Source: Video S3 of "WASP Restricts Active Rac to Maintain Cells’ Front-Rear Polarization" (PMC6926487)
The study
The authors work with migrating Dictyostelium cells and ask what the actin nucleation-promoting factor WASP, and in particular its CRIB motif (the part that binds active Rac-type small GTPases), does in cell polarity and endocytosis.

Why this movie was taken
It compares three versions of WASP, each put back into cells lacking their own WASP (wasA−) and filmed during directed migration. Left panel: normal GFP-WASP (rescue). Centre: GFP-WASPΔCRIB, with 14 residues of the CRIB core deleted. Right: GFP-WASPCRIB, with two conservative substitutions in the CRIB motif (I173A, F179A). Both mutations were designed to disrupt Rac binding. Cyan is the GFP-tagged WASP; magenta is the active Rac marker (PakB CRIB-mRFPmars2), which binds GTP-bound Rac and is cytosolic when unbound. An asterisk, where shown, marks the cell rear. Images were taken every 3 s; the printed clock (min:s) runs from 00:00 to 01:57. Scale bar 10 µm.

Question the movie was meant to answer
Where in a migrating cell are WASP and active Rac found over time, and does this depend on an intact WASP CRIB motif?

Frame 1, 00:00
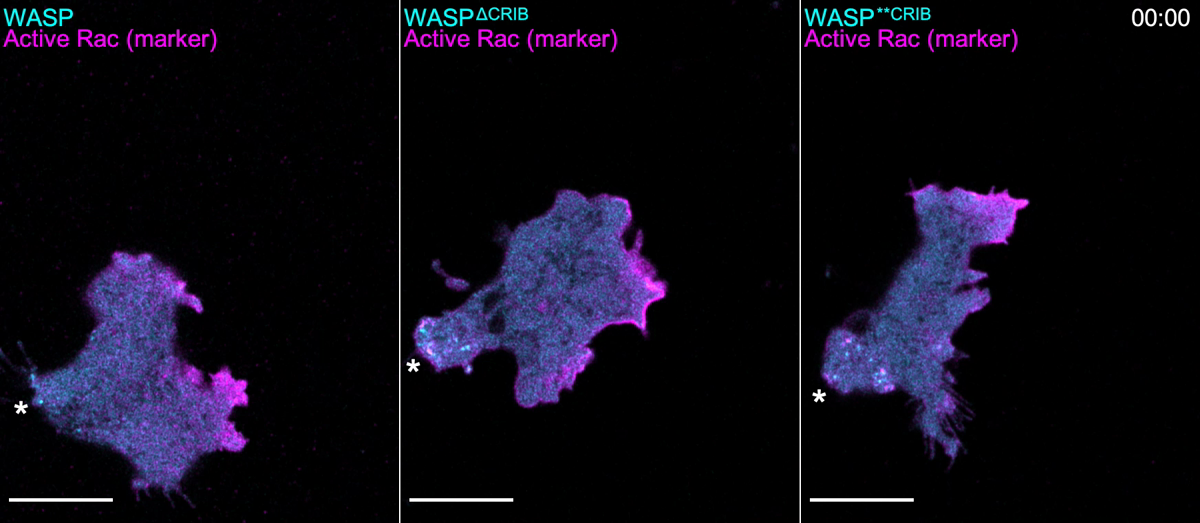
Each Dictyostelium cell crawls by keeping two Arp2/3-driven actin programmes apart. In other work, active Rac at the front works through SCAR/WAVE to build branched actin for pseudopods, while WASP joins clathrin-coated pits in bursts of only 3–4 s, just before actin helps internalise them (PMC5800805). The classical model holds that GTP-Rac binds WASP's CRIB motif to recruit it and release its autoinhibition. The two CRIB mutants test whether WASP needs that contact to find its sites, or whether the contact does something else, such as limiting where Rac stays active.

All three cells are already polarised. The active Rac marker is concentrated along the protruding edges away from the asterisk, so Rac-GTP is high at the front, while most WASP is diffuse in the cytosol. In the rescue cell, small WASP puncta sit at the tapered rear, beside thin fibres that are probably retraction fibres, with no more Rac marker there than in the cell body. Both mutants still form WASP puncta at the rear, so intact Rac binding seems dispensable for recruitment. Their rears are bulbous, however, and both carry patches of Rac marker on or beside some puncta. That hints at misplaced active Rac, but one time point per cell cannot show whether it persists or impedes retraction.

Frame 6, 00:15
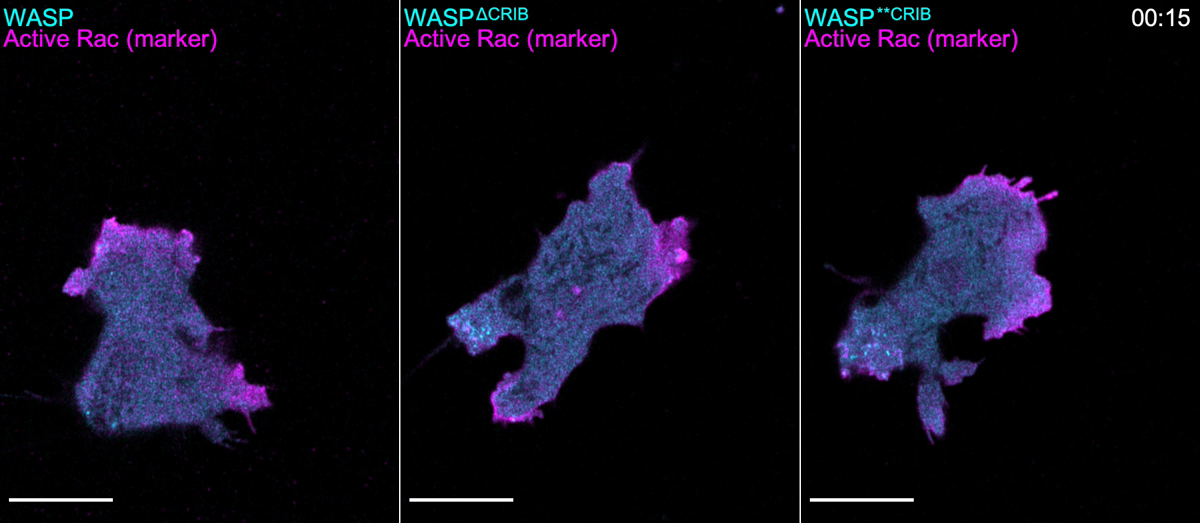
Fronts keep renewing themselves under active Rac in all three cells, while the rears now differ. In the CRIB cell, separate protrusions along the leading side merge into one broad, Rac-rich lamella, so SCAR/WAVE-driven protrusion probably works without WASP–Rac binding. The rescue cell instead extends two competing Rac-rich pseudopods.

The rescue rear pulls in by roughly 3–4 µm, leaving thin retraction fibres, and keeps only a few small WASP puncta with little Rac marker. The ΔCRIB rear advances about as far and the CRIB rear about 2 µm, both still crowded with WASP puncta, so the mutant proteins keep being recruited there. In the CRIB rear, Rac marker stays bright right through 00:15, partly as short arcs that coincide only in places with WASP puncta. In ΔCRIB it starts equally bright but fades by about a third. This supports active Rac lingering at rear WASP sites when the CRIB cannot bind it, perhaps because WASP normally sequesters it. Slow retraction would fit that idea only in the CRIB cell, and single cells also differ in shape and adhesion.

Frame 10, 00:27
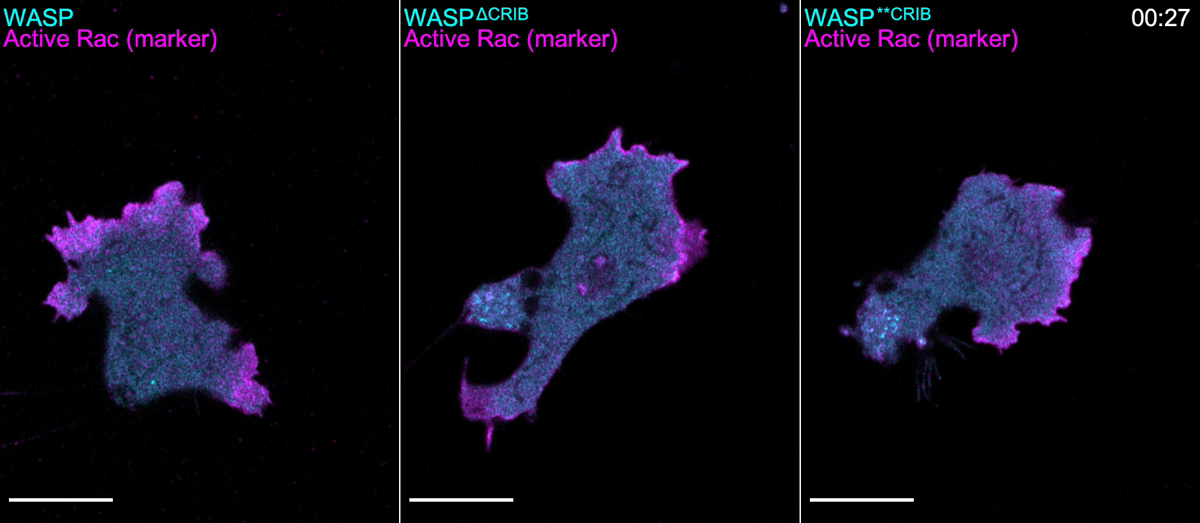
Rear retraction now separates the cells, though only modestly. The rescue cell's rear advances about 3.5 µm and rounds up, while its front splits into several Rac-rich lobes. Its WASP puncta are sparse and mostly last only one or a few time points, with a few briefly appearing toward the front and one bright one at the rear. None carries obvious Rac marker, and such turnover fits single endocytic events.

The mutant rears advance about 2–2.5 µm and keep many more WASP puncta than the rescue rear, probably because new puncta keep forming or old ones disassemble slowly. The ΔCRIB cell also builds a Rac-rich sheet on the lobe beside its rear, so protrusion persists close to the tail. The CRIB cell withdraws a side projection into retraction fibres, and WASP and Rac marker coincide in a spot at their base. Elsewhere in that rear, Rac marker is still bright at 00:18 but drops sharply by 00:24, while seven to nine WASP puncta remain. Mutant WASP can therefore sit there without detectable active Rac, and sustained active Rac at WASP sites is less certain than I suggested.

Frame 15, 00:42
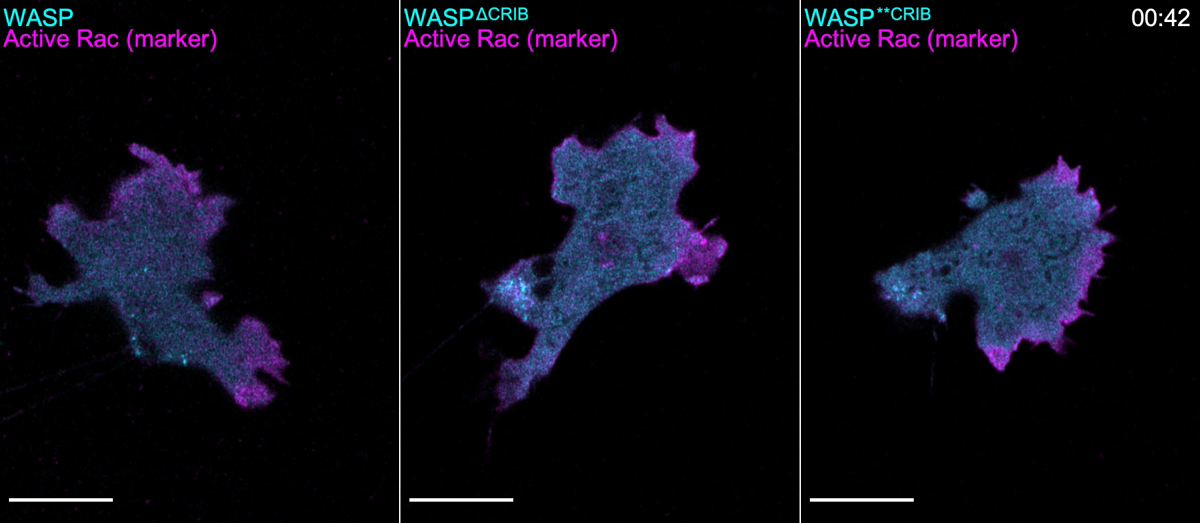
Normal WASP is now recruited in a small burst at the rescue cell's retracting edge. As that rear moves in about 4 µm, bright puncta line up along it from 00:39, near the anchored retraction fibres and without obvious Rac marker. They are probably clathrin-coated pits close to internalisation, the stage at which WASP arrives in other work (PMC5800805). Up front, the lobes on one flank thin and lose Rac marker while the lobe nearest the rear keeps it, so competing pseudopods are being resolved.

The mutant rears are not left far behind: ΔCRIB gains about 2–3 µm and CRIB 3–5 µm. ΔCRIB puncta crowd into a tighter cluster as the tail shrinks, while the Rac-rich sheet beside it fades and withdraws, so that protrusion was less persistent than I implied. The CRIB tail narrows from a bulb to a wedge still holding WASP puncta, while its broad front remains Rac-rich. At the side projection's base, Rac marker fades before the WASP signal, so WASP can outlast detectable active Rac there. The rest of that rear shows little Rac marker throughout. Rac-independent recruitment is therefore well supported; sustained misplaced Rac is not.

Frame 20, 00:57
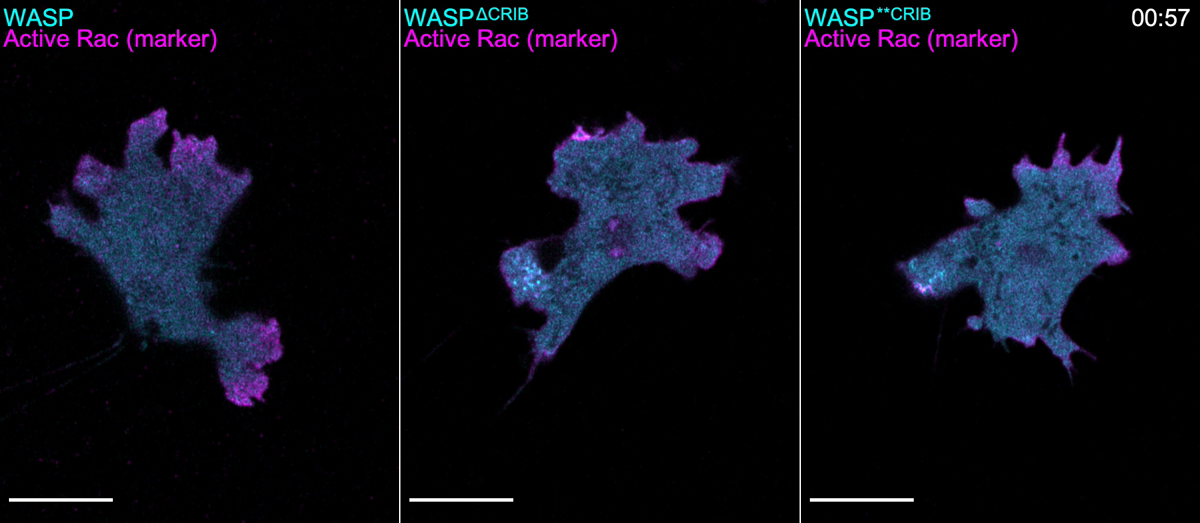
Active Rac reappears at WASP sites in the CRIB rear while that cell's front loses it. As the tail advances about 2.5 µm, its bright WASP puncta thin to roughly three to five, most of them near its edge. Rac marker joins this WASP from 00:51 and brightens through 00:57, so it does not simply follow the amount of mutant WASP. My last note discounted misplaced Rac too strongly: it can return after fading, as expected if normal WASP helps confine Rac-GTP. Meanwhile the broad lamella breaks into narrow, spiky projections and keeps Rac marker mainly on these spikes and one point, perhaps because two ends now compete for Rac or its activators, though fronts also split spontaneously.

The ΔCRIB tail, moving in almost 2 µm, shows a milder version: Rac marker appears on its tightly crowded WASP puncta around 00:48. The tail then rounds up, still full of puncta, and gains a thin Rac-positive rim by 00:57, while a side projection withdraws into a fibre.

In the rescue cell, the rear WASP burst lasts until about 00:51 and is almost gone by 00:57, without visible Rac recruitment, consistent with completed endocytic events. The rear advances about 2 µm and Rac-rich lobes keep extending at the front.

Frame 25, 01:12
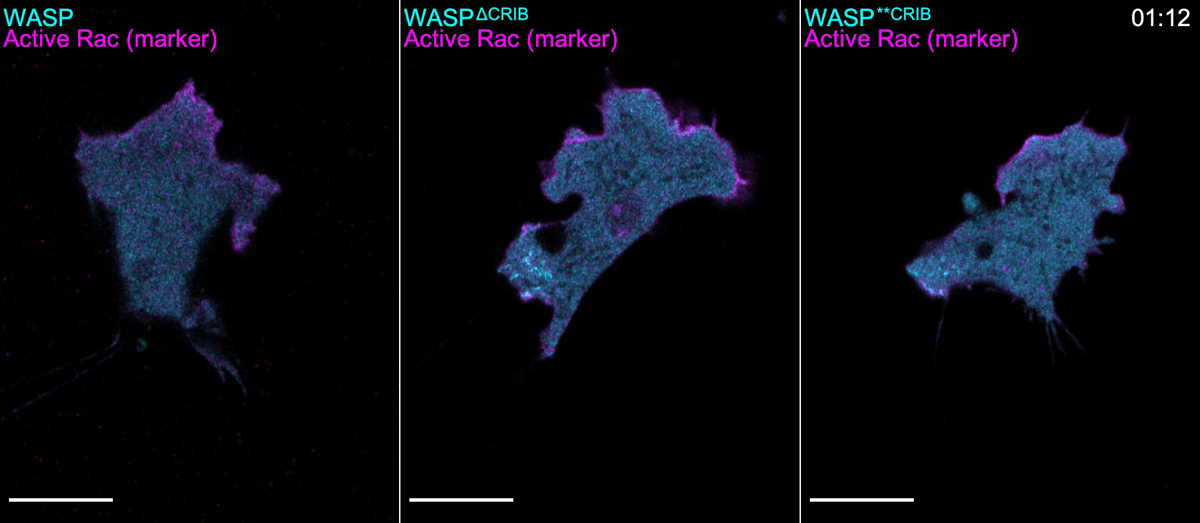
The rescue cell resolves its competing protrusions into a more coherent axis. The Rac-rich lobe near its rear loses marker from about 01:03 and collapses into retraction fibres by 01:09, while the leading lobes merge. The trailing body moves in roughly 1–2 µm with little punctate WASP. Active Rac near the tail is therefore not unique to mutants, but here it drove a pseudopod without a WASP cluster and then switched off.

The ΔCRIB cell also drops a side pseudopod, which loses Rac marker by 01:00 and withdraws, so normal front turnover survives CRIB loss. Its WASP-packed rear barely moves, and from about 01:03 its Rac-positive rim brightens into small points, some with WASP beside them, as if Rac were driving local protrusion there.

The CRIB rear tapers but advances under 1 µm. Rac marker never leaves it: the signal is brightest at 01:00 and patchier afterwards, and it sits beside WASP although few bright puncta remain until about 01:06. Its front spikes meanwhile rejoin into a Rac-lined lamella, which weakens my suggestion that the two ends compete for Rac.

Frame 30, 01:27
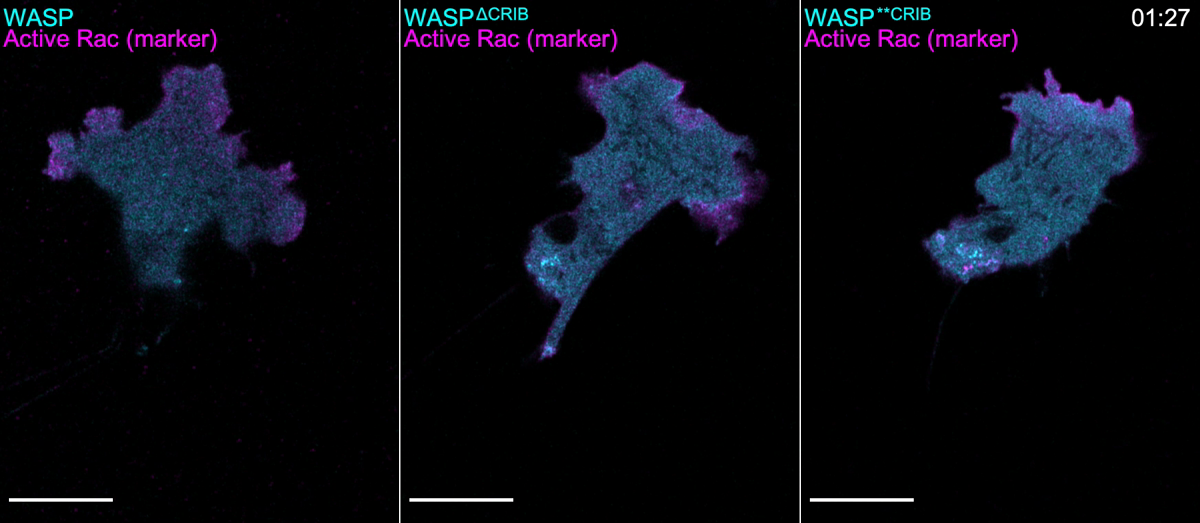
Active Rac now builds up further beside WASP in the CRIB rear, where it has been present since 00:51. The marker condenses at the base of the retraction fibre by 01:15, brightens by 01:18 and stays as spots through 01:27. WASP puncta become more numerous again, crowd around these spots and overlap them only partly, as expected if Rac-GTP builds up at these sites without WASP holding it. This spell has already outlasted the first one, which ended by 00:24, strengthening the case for misplaced Rac. Even so, the tail advances almost 3 µm and the side projection snaps back into fibres by 01:15, so retraction is not blocked.

The ΔCRIB bulb moves in about 2 µm with its WASP cluster, and its Rac-positive points last until about 01:21, then fade by 01:27. A narrow tip beside the bulb stays anchored, drawing out a thin tail with WASP and Rac marker at the end.

The rescue rear advances about 2–3 µm with only scattered, brief WASP puncta and no Rac build-up. Its front splits into three Rac-rich lobes, so the coherent axis I described was short-lived.

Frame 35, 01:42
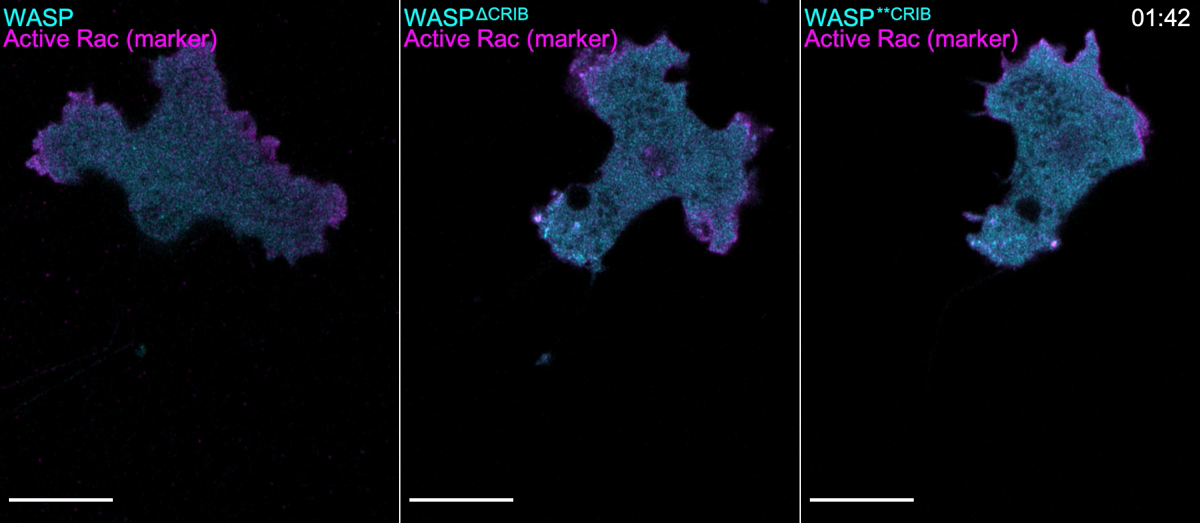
Active Rac in the CRIB rear peaks and then gathers at what look like small local protrusions. At 01:30 its marker lines the side of the tail, at its strongest so far. It condenses by 01:36 into spots at a small nub and by 01:39 into one bright spot with some WASP, still there at 01:42, while a spike across the tail also carries marker. WASP puncta elsewhere dim by about a third but do not disappear, and the Rac marker lessens overall as well. The marker has now been in this rear for about 50 s, strengthening the case for misplaced Rac-GTP. Even so, this tail advances about 4 µm, its fastest stretch since 00:42.

The ΔCRIB cell tears free of its anchored tip. The tail thins by 01:33, breaks by 01:36 and recoils into the bulb by 01:39, leaving behind a fragment carrying WASP and Rac marker. Contraction or forward traction thus overcame adhesion. The bulb itself advances about 3 µm and regains Rac marker beside WASP at its edge from about 01:36.

The rescue rear pulls in about 3–4 µm with almost no clear WASP puncta left and without Rac build-up, as the cell spreads toward opposing Rac-rich lobes.

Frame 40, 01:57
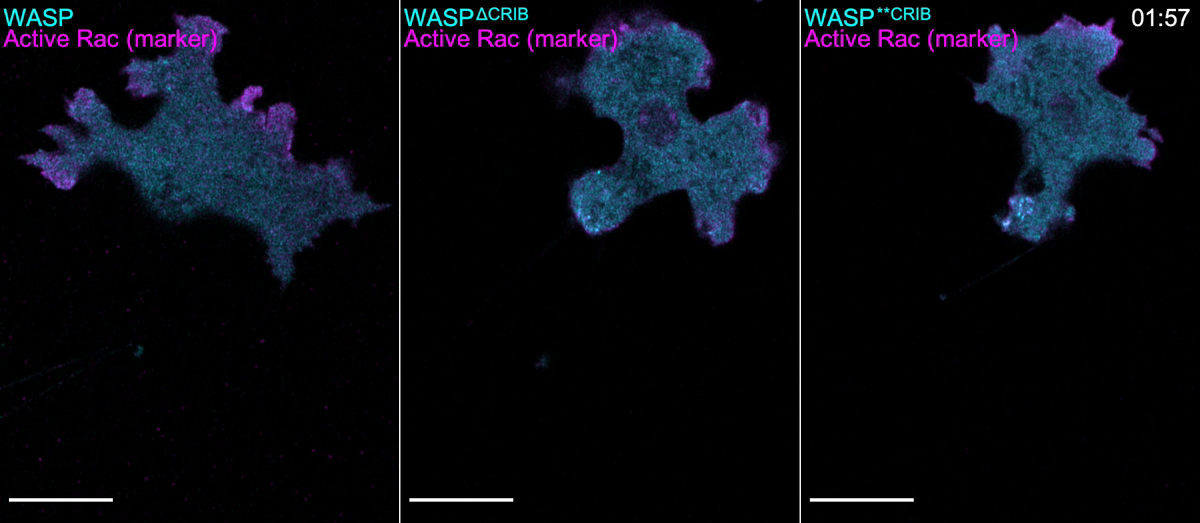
The mutant rears retract here while active Rac is still beside WASP. In the CRIB rear, Rac-rich spots stay at the nubs until about 01:51. WASP then regroups into large bright clusters by 01:54, and Rac marker rises with them and overlaps them more closely than it did at 01:30, while the tail shrinks and moves in about 3 µm. This fits repeated recruitment without Rac binding, though crowding into a shrinking tail may bring both signals together.

The ΔCRIB rear carries WASP and Rac marker together in small nubs until 01:54. These are resorbed by 01:57 as the bulb rounds up and advances almost 4 µm, leaving edge puncta and a thin Rac-positive rim. The round dark compartment at the neck of this bulb disappears between 01:42 and 01:45, as a contractile vacuole would on emptying. Misplaced Rac therefore probably drives local protrusion but does not block retraction.

The rescue rear flattens inward by about 2 µm with brief, Rac-free WASP puncta around 01:48, while its Rac-rich fronts split into fingers. Across the movie, WASP finds the rear without an intact CRIB, which seems needed instead to keep active Rac from building up there; one cell per genotype cannot prove this.

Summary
A migrating Dictyostelium cell keeps Rac-driven protrusion at its front apart from WASP puncta at its rear. In other work, these arise from SCAR/WAVE-driven actin and clathrin-mediated endocytosis, respectively (PMC5800805). All three cells keep Rac-rich fronts that split, merge and retract throughout. The rescue cell forms sparse, brief WASP puncta, with a rear burst at 00:39–00:51 that is nearly gone by 00:57 and never visibly gathers Rac marker. The ΔCRIB rear stays rich in WASP clusters throughout, while the CRIB cluster thins at about 00:45–01:06 and then recovers. Rac marker joins these clusters for long spells: in CRIB at 00:00–00:18 and from 00:51 to the end, and in ΔCRIB at 00:00–00:09, around 00:48, at 01:03–01:21 and at 01:36–01:54, partly alongside small nubs. I earlier emphasised slow mutant retraction, but all three rears advance roughly 20 µm. The rescue rear leads by at most about 3 µm, mainly mid-movie, so misplaced Rac does not stop migration here.

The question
The movie answers it partly. Location is clear: active Rac marks protruding fronts in every cell, and WASP puncta favour the rear with or without an intact CRIB (00:00, 00:27, 00:57, 01:27), so Rac binding is not required for recruitment. Intact CRIB appears necessary to keep Rac marker off rear WASP sites: the rescue rear never rises above its own cell body, unlike CRIB at 00:57 and 01:27 and ΔCRIB at 01:12 and 01:42. A companion movie from the same study agrees, because a cell with no WASP keeps bright Rac marker patches at its rear and a wild-type cell does not. This remains weaker evidence: there is one cell per genotype, overlap is partial and intermittent, and Rac bound to normal WASP could be hidden from a marker that competes for the same site. Endocytosis itself is not shown.

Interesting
1. Both mutants keep a dark compartment at the neck between rear and body, and a smaller, fainter one sits in the rescue rear (00:33–00:51), so it is not a mutant feature. In ΔCRIB, two side by side become one by about 00:48, which disappears between 01:42 and 01:45. In CRIB one grows from under 1 to over 4 µm² between 00:42 and 01:45. This suggests a contractile vacuole filling, fusing and emptying, and in other work that organelle sits at the rear of migrating cells (PMC9344532). I am fairly confident, but it could also leave the focal plane. A vacuole marker such as dajumin, with z-stacks, would tell.

2. Cells leave WASP-containing remnants on the substrate (rescue and ΔCRIB, 01:57). The ΔCRIB fragment visibly tore off by 01:36–01:39. Endocytic sites might be trapped where adhesion fails to release. I am fairly sure of the remnants, not of the cause. Imaging clathrin and adhesion markers on surfaces of different stickiness would test it.

3. Rac marker and WASP at CRIB rears overlap only partly and vary separately: Rac fades by 00:24 while WASP puncta remain, then rises around 00:57 when few remain. Rac might be activated beside endocytic sites and spread when uncaptured. My confidence is moderate, since 3 s sampling is coarse. Rear WASP clusters in both mutants carry F-actin in another companion movie, but its nucleator is not shown. Faster TIRF with clathrin and SCAR/WAVE markers would show the order and whether SCAR/WAVE follows.

